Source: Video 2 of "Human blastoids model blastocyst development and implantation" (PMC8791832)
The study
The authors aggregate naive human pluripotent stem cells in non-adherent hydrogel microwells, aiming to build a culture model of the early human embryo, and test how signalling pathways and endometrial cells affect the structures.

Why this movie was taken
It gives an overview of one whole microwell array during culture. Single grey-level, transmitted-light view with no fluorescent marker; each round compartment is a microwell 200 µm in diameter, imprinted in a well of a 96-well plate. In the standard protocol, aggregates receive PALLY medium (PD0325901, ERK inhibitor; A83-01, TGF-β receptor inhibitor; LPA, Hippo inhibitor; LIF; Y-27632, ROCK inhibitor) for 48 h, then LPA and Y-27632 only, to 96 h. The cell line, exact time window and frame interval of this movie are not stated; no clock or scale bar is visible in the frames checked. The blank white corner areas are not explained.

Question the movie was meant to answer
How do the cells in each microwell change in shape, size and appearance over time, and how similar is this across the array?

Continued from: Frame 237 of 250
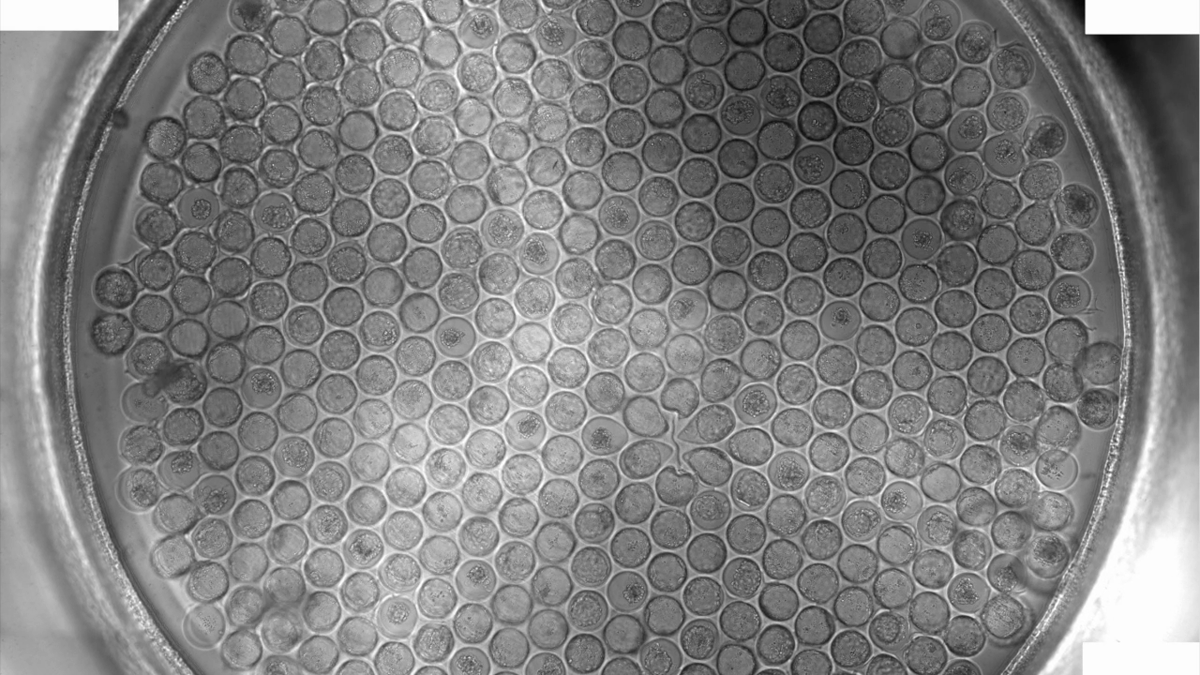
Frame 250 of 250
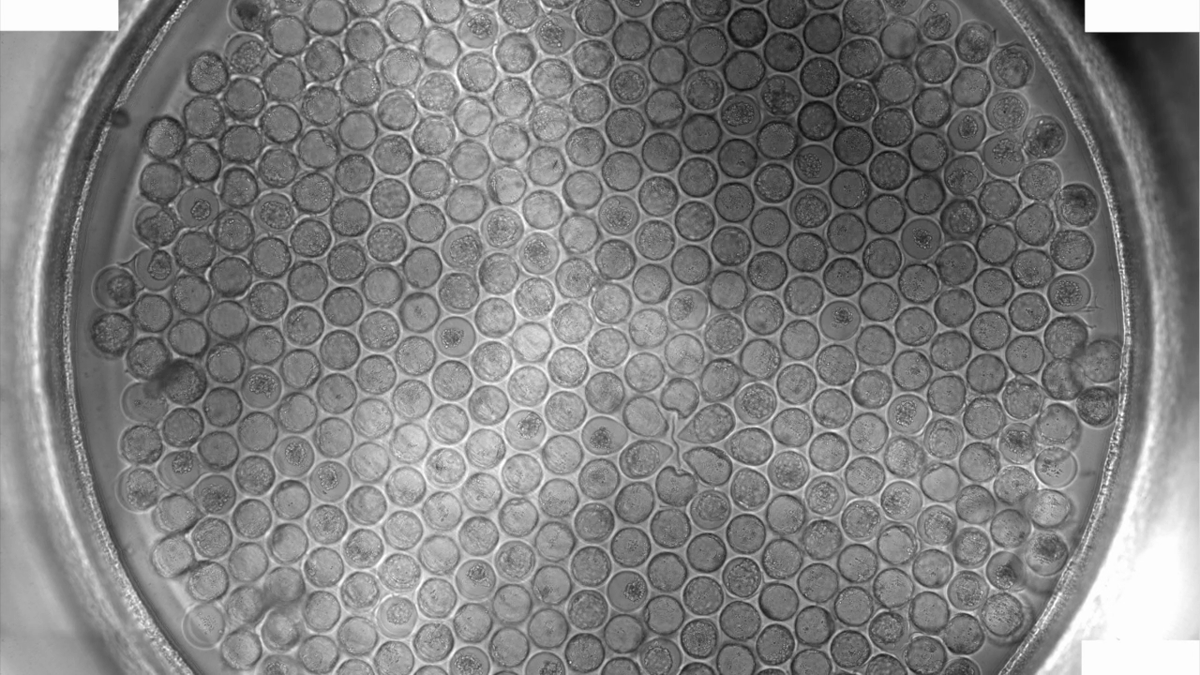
Most vesicles hold their volume to the end of the movie, while individual ones keep losing or regaining it. In the close-up, one broad grainy aggregate draws away from its microwell wall over a few frames and ends as a compact cluster. At the opposite rim, another that had filled its microwell contracts within about one recorded step and stays small, with space around it. This fits fluid escaping through overstretched or dividing outer cells, after which tension in the epithelium pulls it inward; failing cells could also make it leak.

A few compact, grainy clusters widen again, as earlier ones did, probably because the epithelium has resealed and resumed pumping. One that had stayed compact until recently becomes a broad disc, perhaps sealing for the first time.

Overall, cavitation was probably widespread but asynchronous, and repeatedly interrupted by collapse. The persistent small clusters and the sparse rim group show that it was not universal. At least one clear vesicle still carries a compact mass to one side, but outlines alone cannot establish cell fate or an inner cell cluster, so whether these vesicles are organised like blastocysts needs lineage markers.

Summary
Naive human pluripotent stem cells in non-adherent microwells hold on only to one another. Through frame 7 they form loose, ragged clusters a little over half a microwell wide. By frame 41 many have enlarged modestly and a few swell and pale. Enlargement spreads asynchronously through frames 73–139, and by 171–205 most are broad, round structures with more even centres and continuous rims, nearly filling their microwells. From about frame 78, and mostly between 107 and 205, individual structures collapse abruptly and then refill slowly. Proliferation probably contributes to growth, but fast, reversible volume loss fits an outer epithelium that seals, pumps ions inward, draws in water, leaks and reseals, as in blastocysts. ERK and Nodal inhibition drives naive human cells towards trophectoderm in other work (PMC8189439), though the movie tests no pathway. From about frame 205 width plateaus at the walls, with a few late collapses and refills. Small clusters persist throughout. The file repeats each image two or three times (95 distinct ones), and the interval is unknown, so these stages cannot be given in hours.

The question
The movie answers this partly. Median width rises from about 120 µm (frame 1) to 130 (41), 155 (107), 170 (139) and 190 (205–250), as grainy, irregular clusters become mostly smooth-rimmed, paler structures. The array shares this trajectory but not its timing: spread is greatest around frames 107–139, when broad discs sit beside compact clusters, and narrows by 205. About 6% are still narrower than 150 µm at the end. Growth is not monotonic: at least 44 of 320 scorable microwells show an abrupt contraction of 25 µm or more. Cavitation is very probable but not resolved directly, because grains and microwell walls obscure interiors and margins. Width stops reporting growth once structures meet the walls. Cell fates and a measured efficiency of blastocyst-like organisation cannot be obtained; a few off-centre masses are only candidate inner cell clusters. A companion movie of the same study, stained at its end for GATA3 and OCT4, shows one marker around the periphery and the other in off-centre clusters, but that is a different array.

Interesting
1. Expanded structures contract within one or two recorded steps, some losing over half their volume, and most then refill: 36 of 40 large contractions before frame 206 regained their width, typically over 20–35 frames. Human blastocysts also collapse and usually re-expand, for unsettled reasons (PMC10546075). Contraction and refilling are fairly certain; leakage through junctions is inferred. Test: track volumes with a membrane dye and a junction-permeability tracer, with or without Na⁺/K⁺-ATPase inhibition by ouabain, and relate collapse to mitosis.

2. Expanded structures adopt the shape of deformed microwells, and at least two edge structures bulge past their outlines (171–237). Confinement may cap size and load the epithelium, perhaps affecting YAP or collapse. Moulding is fairly certain, any effect on fate speculative. Test: compare microwell widths and hydrogel stiffnesses, measuring pressure, collapse frequency and YAP localisation.

3. A sparse group near the rim never expands, and other clusters lag. Wider starting clusters become broad sooner (rank correlation with onset −0.5), but they do not gain more width by frames 41–107, so this looks like a head start, not faster growth. A minimum cell number may still apply to very sparse groups; poor viability or clonal variation could also explain them. Confidence is low, since cells were not counted. Test: seed defined cell numbers and relate them to expansion, cell death and lineage markers such as GATA3 and OCT4.

